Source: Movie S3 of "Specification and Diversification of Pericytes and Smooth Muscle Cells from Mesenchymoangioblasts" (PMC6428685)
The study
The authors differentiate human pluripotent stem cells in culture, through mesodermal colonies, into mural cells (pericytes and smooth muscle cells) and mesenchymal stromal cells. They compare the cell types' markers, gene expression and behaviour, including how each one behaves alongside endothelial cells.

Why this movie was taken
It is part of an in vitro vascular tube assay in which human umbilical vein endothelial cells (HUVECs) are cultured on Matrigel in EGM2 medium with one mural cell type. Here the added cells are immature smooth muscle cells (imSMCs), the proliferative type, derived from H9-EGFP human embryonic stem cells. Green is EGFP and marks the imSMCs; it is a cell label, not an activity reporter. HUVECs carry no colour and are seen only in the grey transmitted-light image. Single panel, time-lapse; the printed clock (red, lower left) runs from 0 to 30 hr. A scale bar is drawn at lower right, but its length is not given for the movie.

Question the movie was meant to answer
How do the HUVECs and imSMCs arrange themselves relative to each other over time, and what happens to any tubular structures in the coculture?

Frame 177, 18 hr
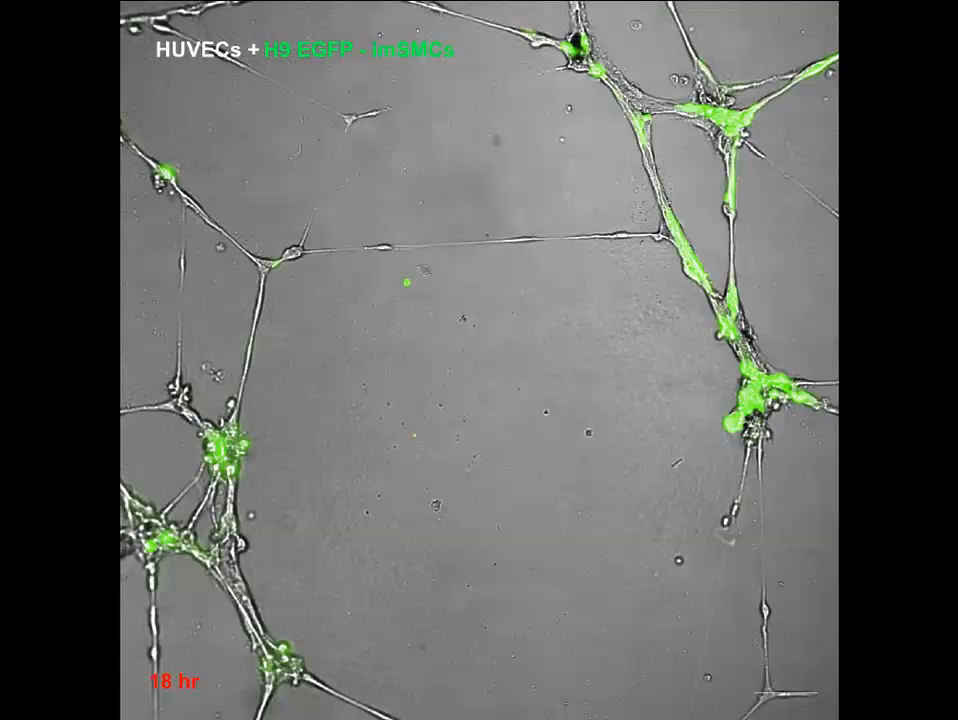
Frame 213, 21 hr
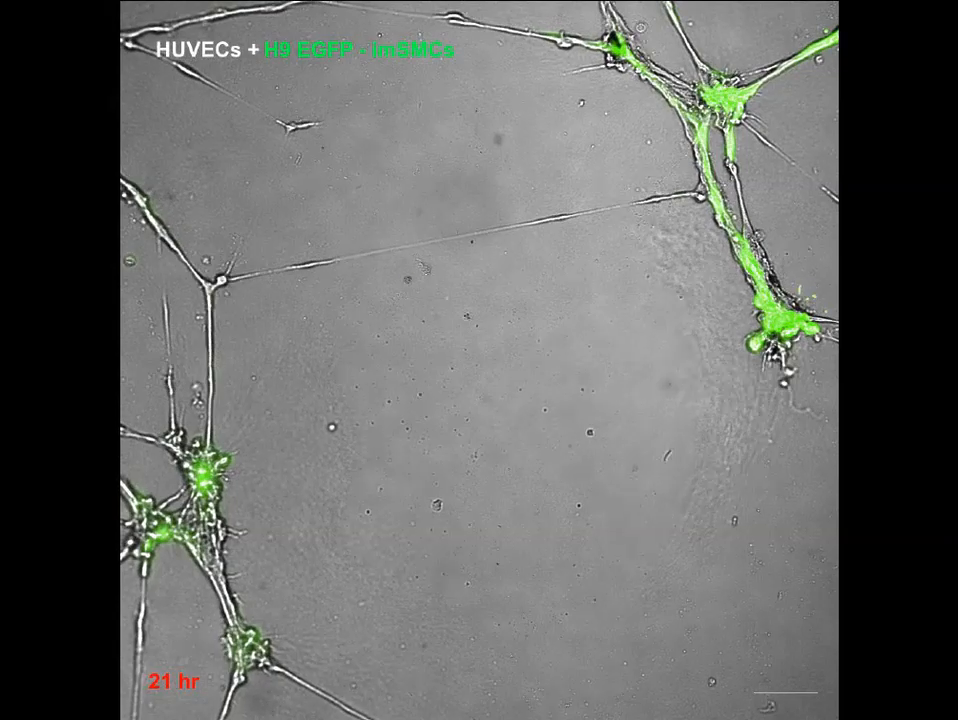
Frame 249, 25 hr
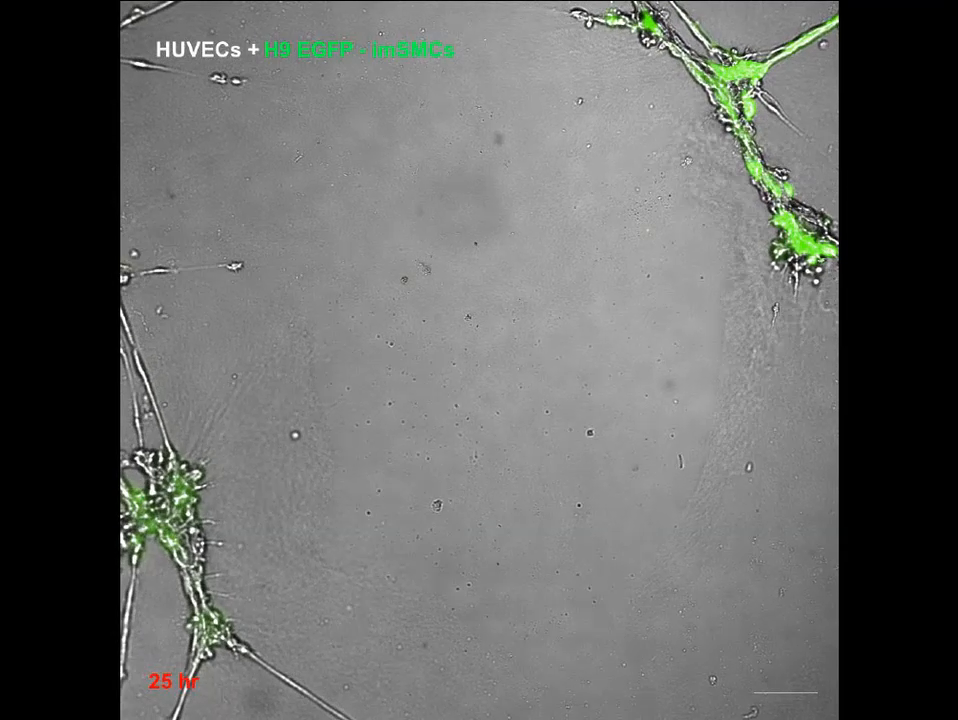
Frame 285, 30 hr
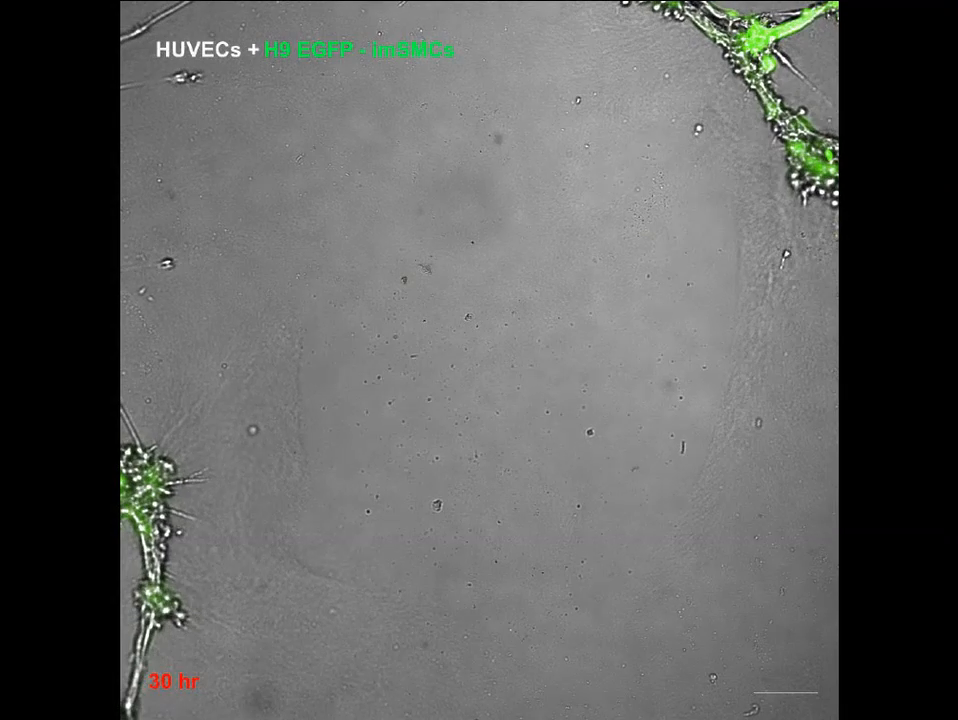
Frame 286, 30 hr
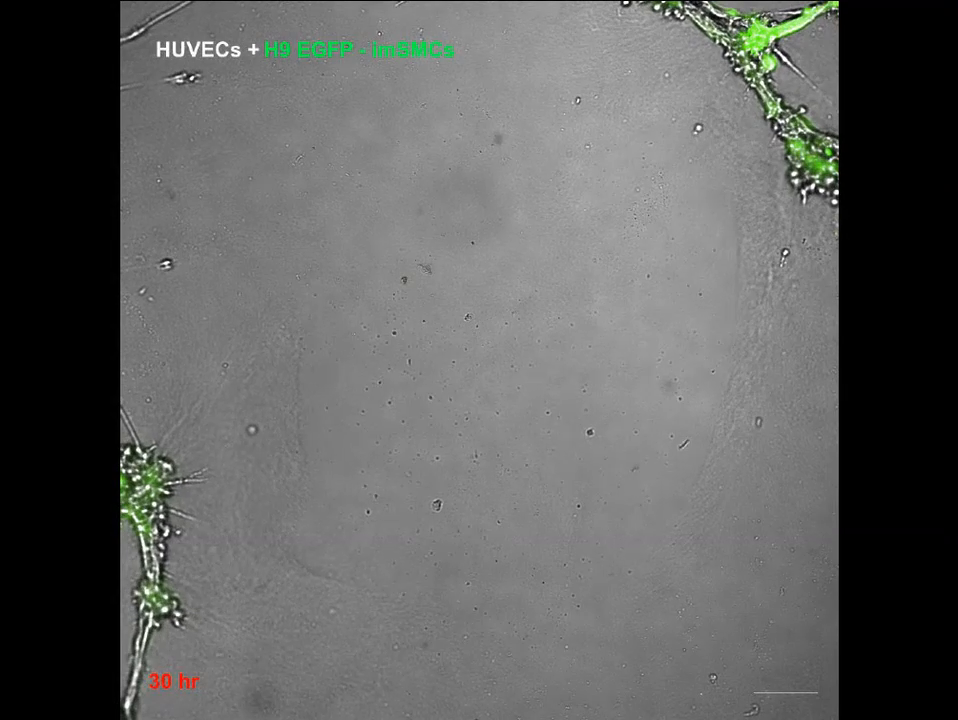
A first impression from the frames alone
Unattached cells and a particle drift outward from about 18 hr, beside specks that stay still. Seen: the isolated cell group moves steadily left, by about a quarter of the field width between frames 177 and 285, with no visible cord pulling it. A round particle lower down also moves left, by less, throughout. An EGFP speck (frames 177-220) and a larger dark speck (to frame 286) stay in place, so this is not stage drift. Inference: a gel sheet is already sliding outward by 18-19 hr, before the long span snaps at about 22 hr and well before the 25-30 hr interval in which the notes report gel transport. Matrix movement could then be a cause of cord failure, not only a consequence. The still specks may lie on the dish or at another depth. Active crawling could explain the cell group but not the particle.

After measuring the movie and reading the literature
Gel beside a cell clump retracts before snap
In one culture of vessel-lining and smooth muscle cells, a sheet that is probably the supporting gel slides towards a contracting cell clump before a long cell strand snaps, but the drifting cell group that prompted the finding was attached to a strand and does not show this.

What cannot be tested comes first. There are no beads, no depth information, no contraction inhibitor and no second smooth muscle movie. So what the moving layer is made of, what pulls it, and whether it breaks cords are all inference.

The first reader offered two moving objects as evidence that gel slides outward before a long cord snaps. One survives. The round particle drifts 108 px left over frames 178-286, while four dark specks stay put. It is not alone: before the snap, 15 of 16 tracked features in the sheet left of the gap moved left by at least 10 px, against 0 of 24 in the gap floor. The sheet has an edge that recedes towards the left-hand clump in all nine time windows. This looks like gel drawn from a growing hole, though a cell-made layer is not excluded.

The cell group fails as evidence. With contrast raised it has a cord to the upper left and, at first, another below; it is a former network node. Three specks near its path moved no more than 2 px while it moved about 61. It is probably reeled in by its cord.

The long span breaks at frames 215-218, and the particle was already moving at about -0.8 px per frame. So the snap did not set the sheet moving. When movement began is unknown: frame 177 follows a jump and refocus, and tests before it were inconclusive. Nor does moving first make the gel the cause, because clump, cord ends and sheet move together. On the right, 0 of 7 tracked features moved 10 px, so the claim covers the left side only.

Movie S1, with pericyte precursors, is a weaker contrast than it looked. Only 6 of 116 features moved 10 px by frame 212, but 45 of 91 had by frame 285, mostly a slow upward shift. The difference may be one of degree, in one movie per condition.

The source paper says smooth muscle cells pull tubes apart and shows clumps and lost tube length (Figure 4). It also shows that imSMCs shrink collagen gels more than imPCs do (Figure 5). I found no mention of Matrigel movement. PMC6834294 describes the same process in other cells: contraction tears the cell-Matrigel composite, matrix features move with cells, holes enlarge and narrow clusters break. PMC6327038 tracks beads under endothelial networks.

This is an expected process in a new cell pairing. It warns that tube loss in this assay may partly measure gel movement; beads with and without a myosin inhibitor would decide.

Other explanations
1. Stage drift or crop shift: excluded after frame 177 by fixed specks and 0 of 24 floor features moving. <1%.
2. Floating particle in a current: ~5%; its speed matches the adjacent texture and 15 of 16 features agree.
3. Active crawling: cannot explain the texture; ~10% for the cell group, which has a visible retracting cord over still specks.
4. Sheet is thin cell protrusions or cell-made matrix, not Matrigel: ~15%, not excluded without beads.
5. Focus or compression artefact: the refocus at 176/177 and weak-texture compression make onset and the first appearance of individual specks unreliable; they do not produce consistent motion after 177.
6. Recoil after the break as origin: excluded for the left particle, which moved at -0.84/-0.75 px/frame before it.
7. General slow gel shrinkage in any coculture: partly supported, since Movie S1 also shifts slowly. The S3 difference may then be of degree.

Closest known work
PMC6834294 (opened; 2019): nearest. Contractile forces tear the cell-Matrigel composite; tracked ECM features co-move with cells; holes enlarge; long narrow clusters break and retract. It uses single cell types. Left as new: only that it can be seen in one HUVEC + imSMC coculture, before a particular cord break.
PMC6327038 (opened; 2019): beads in Matrigel show endothelial networks recruiting matrix with little elastic recovery; endothelial cells alone, assembly rather than regression.
PMC11118126 (opened): airway smooth muscle traction transmitted through Matrigel/collagen; no endothelium.
PMC4497669 (opened): SMC cocultures kept endothelial networks stable; no gel tracking.

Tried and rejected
Single-pair block matching: right sign at left, few good windows. Ensemble correlation: agreed at left, locked onto static specks elsewhere, and its shuffled null passed everywhere. Kymograph alignment: clear at left after 177 (0.33-0.50, null <=0.08), but mid, right and upper-left scores are near the S1 level. Two-axis window test: 18 left against 0 right moving windows at x<450 in S3 frames 177-213, but S1 had more high scores in scattered directions (53 of 119 against 24 of 115), and before 177 S3 did not exceed S1; so the score is not used, and my earlier claim of an onset by frame 145 is withdrawn. My earlier statement that S1 lacks gel movement is narrowed. Individual speck unmasking was inconsistent. Some full-length tracks (cell group, cord node, right-hand debris) had low scores and are not used. Other searches gave nothing closer.

